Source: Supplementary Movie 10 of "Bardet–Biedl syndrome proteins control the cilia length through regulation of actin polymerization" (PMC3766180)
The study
The authors use primary kidney cells from wild-type and Bbs4 or Bbs6 null mice, among other models, to ask what BBS proteins do in the actin cytoskeleton, cell behaviour and cilia.

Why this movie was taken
Movies 7–10 belong to the micropipette aspiration tests of wild-type and Bbs4 null cells, with or without Actin-GFP. Which of these groups this file shows is not stated. Cells were trypsinized and tested in suspension. A single cell is held at the tip of a glass micropipette (inner diameter 6.5–7.5 µm) with a small tare pressure, then suction is applied up to 7 cm H2O at 5.48 cm H2O/s. This is a single greyscale panel that looks like brightfield; no fluorescent marker is evident. The methods give one image every 1.63 s for 180 s and a pixel size of 0.11 (printed as mm, presumably µm), but the file has only 28 frames, so its interval is unsure. No clock or scale bar is printed.

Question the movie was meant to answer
How does a suspended cell deform under suction into the pipette, and how far is it drawn in over time, as a measure of its stiffness?

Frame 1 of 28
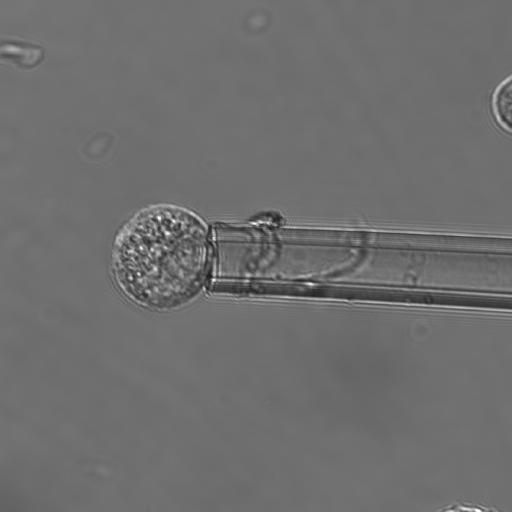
The system is a single mouse kidney cell, detached by trypsin and held by suction at a glass pipette mouth. A paired fluorescence recording of the same cell shows that it carries Actin-GFP, although its genotype is still not stated. Without adhesions to pull on, the cell has rounded up: its contractile actomyosin cortex under the plasma membrane and the pressure of the cytoplasm balance into a near-sphere, with a smooth outline and no obvious blebs. Organelles and vesicles fill much of the cytoplasm with coarse granules. A smoother region on the pipette side is probably the nucleus; it coincides with a region poor in Actin-GFP.

The cell is two to three times wider than the bore, so it can enter only by deforming. In suspended cells generally, the cortex resists first, then the viscous cytoplasm and stiffer nucleus shape a slower creep. The test asks whether losing Bbs4 changes that resistance, presumably through actin. Actin-GFP may itself add stiffness, as it did in human mesenchymal stem cells (PMC4769141).

At this moment the cell seems to be at its holding state. No tongue is clear in brightfield, but the paired Actin-GFP image shows a shallow, cortex-lined cap bulging about 0.3 bore widths past the rim, so the small tare pressure, if that is all that acts yet, already bends the cortex without drawing the cell in. The curved lines farther down the bore are separate from the cell, probably residue on the glass, and should not be taken for its leading edge.

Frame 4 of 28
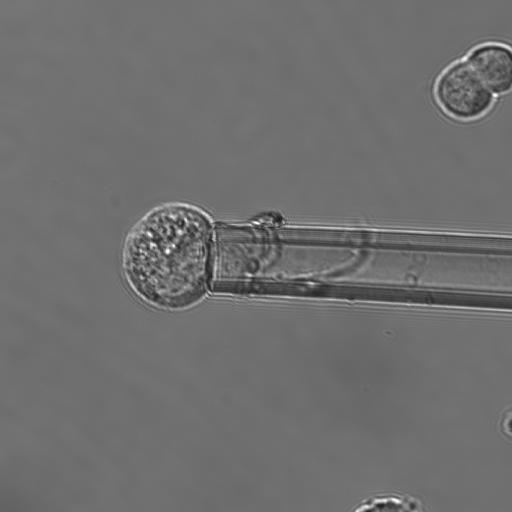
The cell has yielded to suction. A granular tongue of cytoplasm now fills the first part of the bore, and the cell's far side has moved toward the mouth by about a tenth of its diameter. About half of the tongue's gain comes in the first frame step, and the next two keep adding length at a falling rate.

A quick entry followed by slower advance is what a viscoelastic body does under a rapid pressure rise: the cortex and its actin network probably stretch at once, then crosslinks slip and cytoplasm flows slowly. The stated pressure ramp would last only about 1.3 s, less than one image interval, so the later advance is probably the cell's own creep, if the ramp began with the first step.

The tongue is now about one bore width long and carries a small rounded bud at its tip. In the paired Actin-GFP recording the bud is dimmer than the tongue behind it, so it is probably a bleb, where suction has lifted membrane off the cortex at the leading edge, as reported in aspirated chondrocytes (PMC4769095). Its thinness could also dim it, and residue on the glass lies close by. The body outside the pipette stays round and unblebbed. The actin-poor region, probably the nucleus, has been pulled to the mouth and its edge has started to enter.

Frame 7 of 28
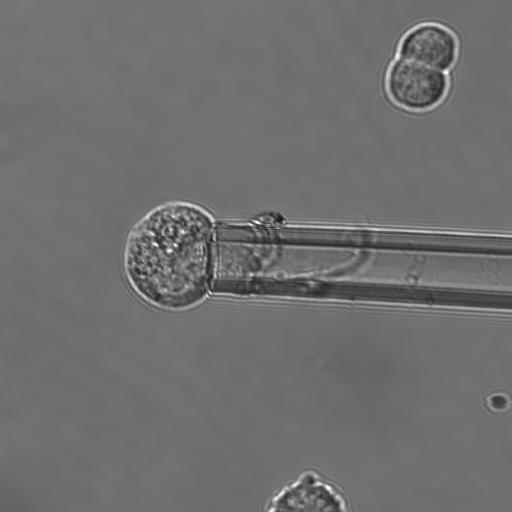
The cell has settled into slow creep. Its far side has moved toward the mouth by only about a fiftieth of its diameter, with no sudden step. Inside the bore, the part of the tongue's front beside the tip bud has advanced by roughly a sixth of a bore width and is catching up with the bud, which itself has hardly moved. In the paired recording, Actin-GFP in the bud has risen to nearly the level of the tongue behind it. The probable bleb is therefore being taken back into the tongue, either because a new cortex forms under its membrane or because cytoplasm and old cortex fill it from behind.

The tongue is already longer than the bore's radius. A simple liquid drop held only by surface tension would then run into the pipette if suction stayed above its threshold. This cell does not, so an elastic actin network, very viscous cytoplasm, or the probable nucleus wedged in the mouth is probably sharing the load. Suction that only just balances cortical tension would look similar, and the pressure is not shown.

The outer body remains round and unblebbed, though its granules have shifted a little, as expected if cytoplasm is slowly rearranging toward the mouth. The free cells nearby, a smooth pair and one with a knobbly surface, drift and turn passively in the fluid; they are not responding to the test.

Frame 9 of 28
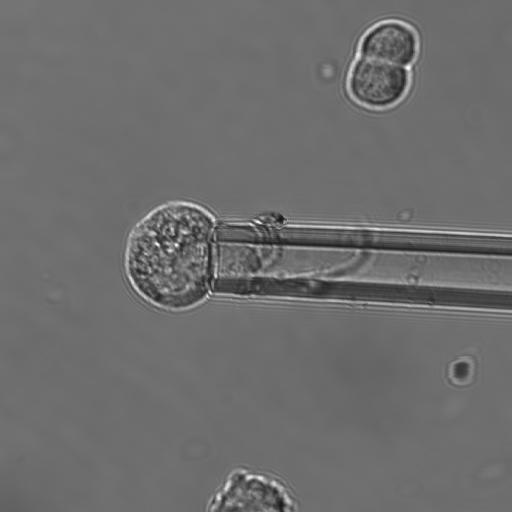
The held cell has almost stopped deforming. Its far side has moved toward the mouth by no more than about a hundredth of its diameter, and the granular tongue, now about 1.2 bore widths long, has gained very little length. Resistance inside the cell is therefore nearly balancing the suction. The stretched cortical actin network probably carries much of that load, though slow flow of a very viscous cytoplasm is not excluded over so short an interval.

The tip bud no longer stands out: the rest of the front has come level with it, and the tongue ends in one smooth, dense cap. In the paired recording this cap is evenly rich in Actin-GFP, which fits a cortex that is continuous again across the leading edge. No bleb forms at the outer surface. The actin-poor region, probably the nucleus, bridges the mouth, with its leading edge about half a bore width inside, so it may be adding to the resistance.

The free cells drift together along the pipette, past the held cell, so they mark flow in the chamber. The held cell stays put, which shows that suction keeps it seated.

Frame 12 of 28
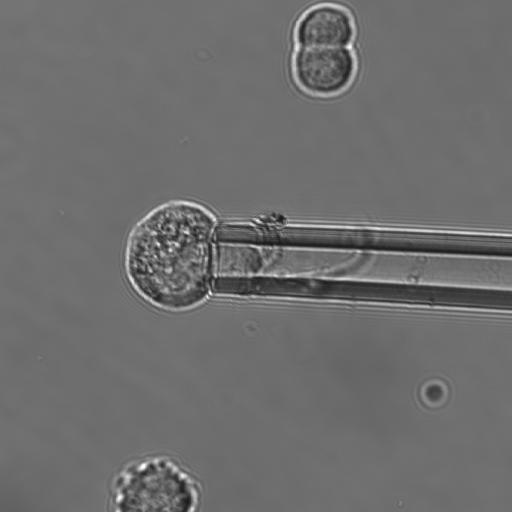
The held cell has reached a near-plateau. Its far side has not measurably moved, and the tongue's dense, rounded front has advanced by no more than the uncertainty in locating it. This strengthens the case for load-bearing by an elastic structure, probably the crosslinked cortical actin network: a purely viscous cell under suction above its threshold should keep flowing in. A fall in suction to the balance point would look the same, and the pressure is still not shown.

Inside the outer body, the granule pattern shifts slightly without net transfer into the bore, so organelles are probably jostling locally, though focus may contribute. The body stays smooth and bleb-free. The probable nucleus keeps its place across the mouth, partly inside the bore, where the paired Actin-GFP recording shows an actin-poor region.

The drifting knobbly cell now shows many small rounded protrusions around its rim. They resemble blebs, where membrane has lifted from the cortex, but folded surface membrane left after rounding is also possible. The outer surface of the held cell shows nothing similar, which suggests its membrane is well anchored there.

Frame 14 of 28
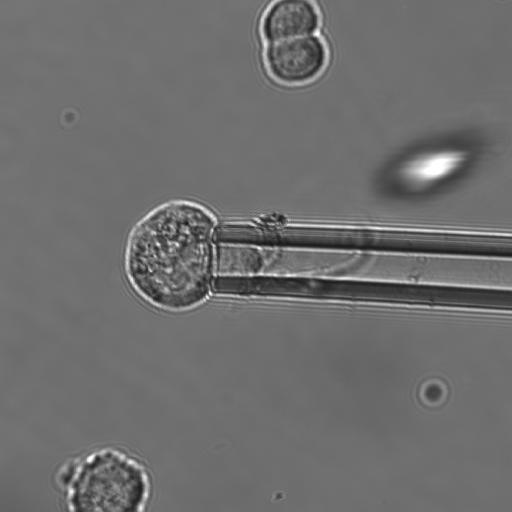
The held cell keeps its deformed shape, with no measurable advance: its far side is in the same place and the dense, rounded front of the tongue has not moved along the bore. The load and the cell's resistance are still balanced, most simply by a stretched, crosslinked actin cortex with possible help from the nucleus, although pressure at the balance point remains an alternative. The outer body stays smooth and unblebbed. Its granules change only slightly, so there is no sign of bulk cytoplasmic flow toward the mouth.

The knobbly free cell keeps its ring of small protrusions and now shows a larger lump on one side. This could be a growing bleb, but the cell is also drifting and turning, so an existing bleb or attached fragment may simply have come into view. The smooth pair tilts as a unit and keeps its flat shared boundary, so the two cells are firmly joined, either by adhesion or as daughters of a recent division.

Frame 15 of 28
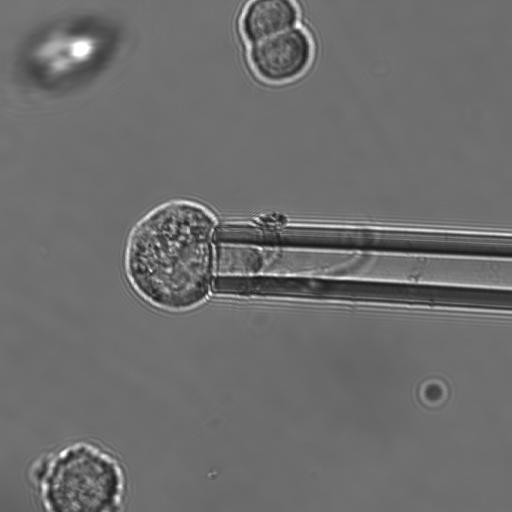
The held cell did not measurably deform over this interval. Its far side, the dense rounded front of the tongue and the probable nucleus lodged across the mouth all stay close to where they were, so the plateau persists and the load is still balanced. Only the fine granule texture shifts, which fits local jostling of organelles, or slight focus change, without flow of cytoplasm into the bore. The smooth, unblebbed outer surface shows no sign of the cortex tearing or losing its hold on the membrane.

The knobbly free cell carries its side lump along at about the same size and position as it drifts. That argues against a rapidly growing bleb; a stable protrusion or an attached fragment is more likely. The smooth pair drifts the same way and keeps its shared boundary, so its junction withstands this gentle flow. Despite that flow, the held cell stays seated, so suction still holds it even though it draws in no more of the cell.

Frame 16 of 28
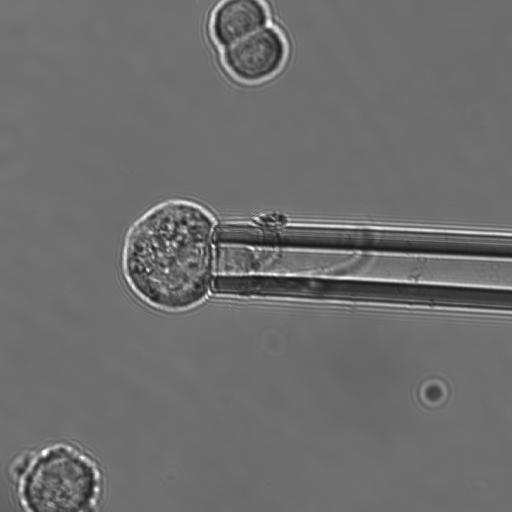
The held cell has begun to withdraw from the pipette, the first reversal since it yielded. Its tongue has shortened by about an eighth, from nearly 1.2 to 1.0 bore widths, while the rim stays put and the far side moves away from the mouth by roughly a fiftieth of the cell's diameter. The paired Actin-GFP recording shows the same retreat of the cortex-lined tip, and the actin-poor region, probably the nucleus, has drawn back almost to the mouth.

The likeliest cause is a fall in suction, letting the stretched cortical actin network and cortical tension pull cytoplasm back. A second Actin-GFP cell in this series, filmed separately, starts to withdraw at the same frame number, which favours a programmed pressure change over a decision made by this cell. The pressure is not shown, however, and some aspirated chondrocytes retract on their own (PMC4769095), so myosin-driven contraction could contribute. Either way, recoil shows stored elastic or contractile force, not purely viscous flow. Drag from the chamber flow is unlikely, because free cells drifted the same way throughout the plateau without moving this cell.

The outer body stays smooth and unblebbed, and most of the tongue remains inside, so any recovery is far from complete.

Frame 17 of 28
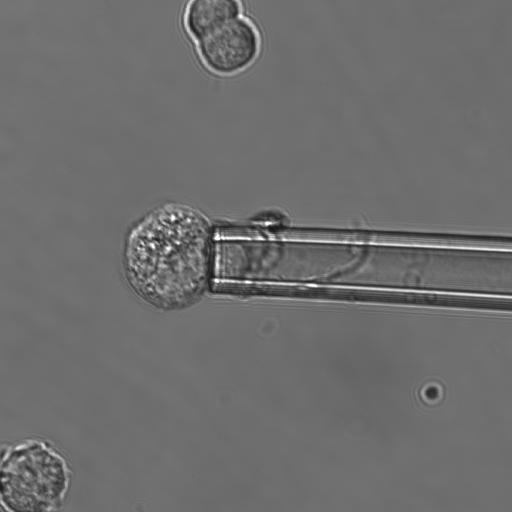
The held cell keeps withdrawing. Its round-fronted tongue has shortened by roughly another tenth and now reaches slightly less than one bore width into the pipette, while its far side stays put within the uncertainty of its edge. The paired Actin-GFP recording shows the same retreat. The recoil seen in the last note is therefore real and continuing, as expected if cortical tension and stretched actin are pulling cytoplasm back against viscous resistance after a fall in suction. The cell does not spring back to a sphere at once, so the recovery is damped.

The focal plane has shifted strongly, reversing the contrast of glass and cell edges, so brighter granules cannot be read as cytoplasmic flow, and part of the small change in length could come from focus.

A thin, granule-poor margin now shows around the body. It coincides with a peripheral band rich in Actin-GFP in the paired recording, so it is probably cortex that excludes organelles. No large bleb appears. The free cells drift on, the pair still joined, while suction keeps the held cell seated.

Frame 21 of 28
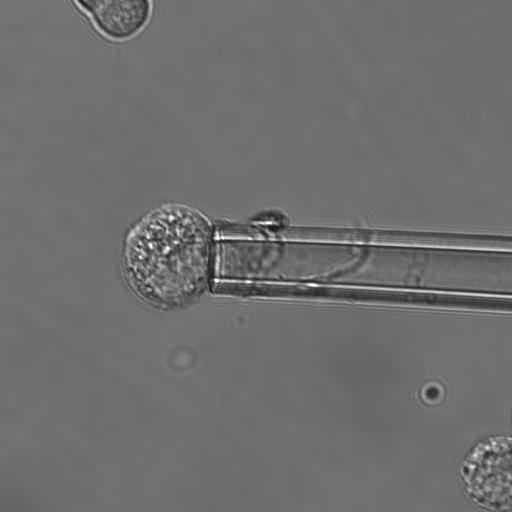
The held cell is steadily leaving the pipette. Its tongue has shortened by about a fifth, from roughly 0.9 to 0.75 bore widths, with each frame step smaller than the one before, while the rim has not moved. Focus is nearly constant over this interval and the rounded front can be followed back toward the mouth, with the same retreat in the paired Actin-GFP recording, so this is genuine recovery. The far side moves away from the mouth by only about a hundredth of the cell's diameter, because the narrow tongue holds little volume compared with the body. The decelerating return fits cortical tension and a stretched actin network pulling cytoplasm back against viscous resistance toward a new balance with lower suction; the pressure itself is not shown.

No further cytoplasm enters the bore, and the body stays unblebbed. The coarse granules remain crowded in the same region, beside the smoother probable nucleus, which now sits at the mouth with little inside the bore, so the cell's interior is not being broadly rearranged. The knobbly cell has drifted away, and a different granular cell has arrived with the flow.

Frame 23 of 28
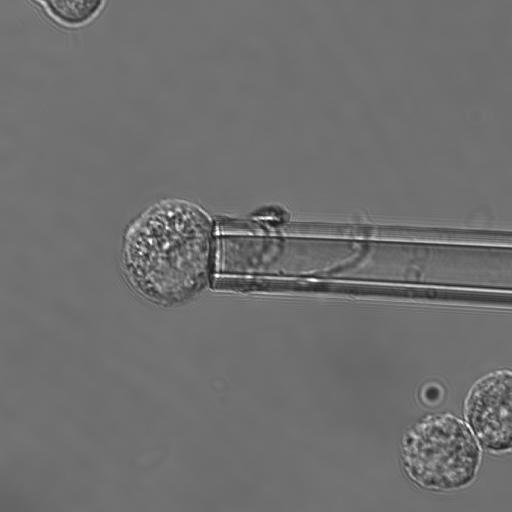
The held cell's recovery is slowing to a stop. Its tongue has lost only about a further twentieth of its length and now reaches about 0.7 bore widths into the pipette, close to the limit of what can be judged, and its far side stays put within edge uncertainty. The fading rate continues the decelerating recoil, as if cortical tension and stretched actin, opposed by viscous cytoplasm, are approaching a new balance with whatever suction remains. The cell and pipette shift sideways together slightly, so the seal holds and this movement is not a cell response. The body remains unblebbed, and its coarse granules stay crowded beside the probable nucleus.

The newly arrived granular cell proves to be touching a second one, still partly out of view, and the two drift together. The visible outlines are rounded and meet along only a short boundary, unlike the smooth pair's broad, flat one. Their cortical tension probably outweighs weak adhesion, perhaps because trypsin removed surface adhesion proteins, though chance contact in the flow is also possible.

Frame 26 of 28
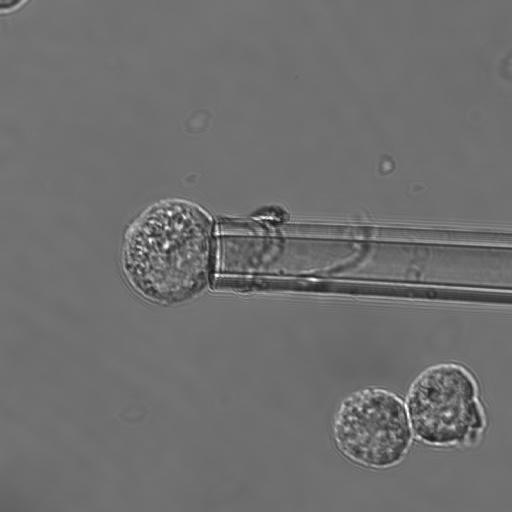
The held cell did not measurably deform: its far side and the granular tongue in the bore keep their positions relative to the rim. Recovery has levelled off with the cell still partly drawn in, so the remaining suction and cortical resistance are close to a new balance, with no renewed creep. The same coarse granules stay crowded beside the probable nucleus, and the surface remains unblebbed, so the cortex still appears intact after being stretched and partly released.

The free pair drifts on and turns as a unit while keeping its contact, which favours real adhesion over chance collision. Its second cell is now fully in view, and opposite the contact it carries a ragged flap with small lobes. This could be blebbing, leftover membrane from an earlier spread state, or attached debris; its changing outline may only reflect turning. The dark spot that seems to enter this cell stays put as the cell passes, so it is not an organelle.

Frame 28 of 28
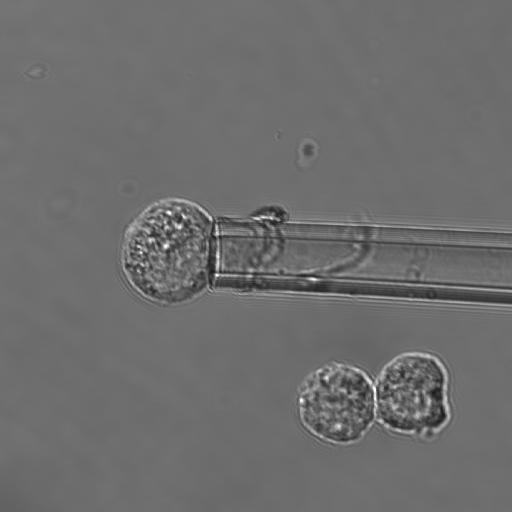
The held cell ends the movie nearly still, on a shorter plateau than the one it reached under the strongest pull. Its far side, the rim contact and the granular tongue, about 0.65 bore widths long, keep their positions, and even individual coarse granules beside the probable nucleus hold nearly the same arrangement. So little cytoplasm is flowing, which fits the remaining suction balanced by a cortical actin network and tension, with a smooth, unblebbed outer surface. Overall, the cell entered quickly, crept to about 1.2 bore widths, held there, then recoiled and gave back roughly 60% of what it had gained. Arrest followed by partial recovery is viscoelastic, mostly solid-like behaviour; the part not recovered could be lasting deformation, slow recovery still under way, or suction that never fell to its starting value. Without the pressure record or genotype, this one cell cannot show what Bbs4 does to stiffness.

The free pair keeps its contact while drifting and turning, further supporting real adhesion. The second cell's ragged flap now appears as a shallow notch with a small lobe below it; turning and focus probably explain this better than active retraction.

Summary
A detached kidney cell resists suction through its contractile cortex, crosslinked actin, viscous cytoplasm and probably its nucleus. A paired recording shows that it carries Actin-GFP, and that recording outlines the tongue that glass residue blurs in brightfield. In frame 1 the cell is nearly spherical, with only a shallow cap, about 0.3 bore widths, past the rim. It enters quickly over frames 1–4, and a small actin-poor bud, probably a bleb, appears at the tongue's tip at frame 4 and is absorbed by frames 8–9. The tongue plateaus at about 1.2 bore widths in frames 9–15. From frame 16 it withdraws, fast then slowly, to about 0.65 bore widths by frame 28, giving back roughly 60% of its gain. The actin-poor region, probably the nucleus, slides part-way into the mouth and draws back again. The outer body stays smooth, and its granules stay crowded beside the probable nucleus. If the 28 frames span 180 s, the plateau runs from roughly 50 to 95 s; 28 frames would then be about every fourth image of a 1.63 s series. At 1.63 s per frame it would run from 13 to 23 s.

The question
The movie answers this partly. The cell deforms as a mostly solid-like viscoelastic body: rapid entry (frames 1–4), slow creep (4–9), arrest (9–15), then partial, decelerating recovery (16–28). If the bore is 7 µm wide, the tongue reaches about 8–9 µm and ends near 4.5–5 µm. Continued flow, expected of a liquid-like cell above its threshold, does not occur. A second Actin-GFP cell in the series also starts to withdraw at frame 16, so a programmed fall in suction is the likely cause, but no pressure is shown. Stiffness cannot be calculated reliably without the pressure trace and frame interval. Actin-GFP itself raised the equilibrium modulus of human mesenchymal stem cells (PMC4769141). With one cell of unstated genotype, the movie does not show whether Bbs4 loss alters stiffness.

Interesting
First, the cell recoils but does not fully recover by frame 28. Confidence in the recoil is high, because brightfield and Actin-GFP agree at constant focus; its cause is less certain. Repeating with recorded pressure, a longer release, and with and without blebbistatin would separate elastic recoil, myosin pull and lasting deformation.

Second, a bud at the leading edge starts dimmer in Actin-GFP than the tongue and brightens over frames 4–8. In aspirated chondrocytes, membrane lifts off the cortex at this site, and loss of the ciliary protein IFT88 slows the return of actin (PMC4769095). Here a bleb is probable but not proven, since a thin bud would also look dim. A membrane dye with faster imaging in both genotypes would test whether Bbs4 affects membrane–cortex attachment or repair. Separately, a free cell carries many knobs around its rim (frames 9–16); a viability dye would show whether it is dying.

Third, free doublets have different contacts: one broad and flat (frames 9 and 15), the other short (frame 28). Confidence is high for the shapes and moderate for true adhesion. The broad pair could be recently divided daughters, the short one cells with trypsin-weakened adhesion. Midbody and cadherin staining, plus dual-pipette separation in both genotypes, would test this.

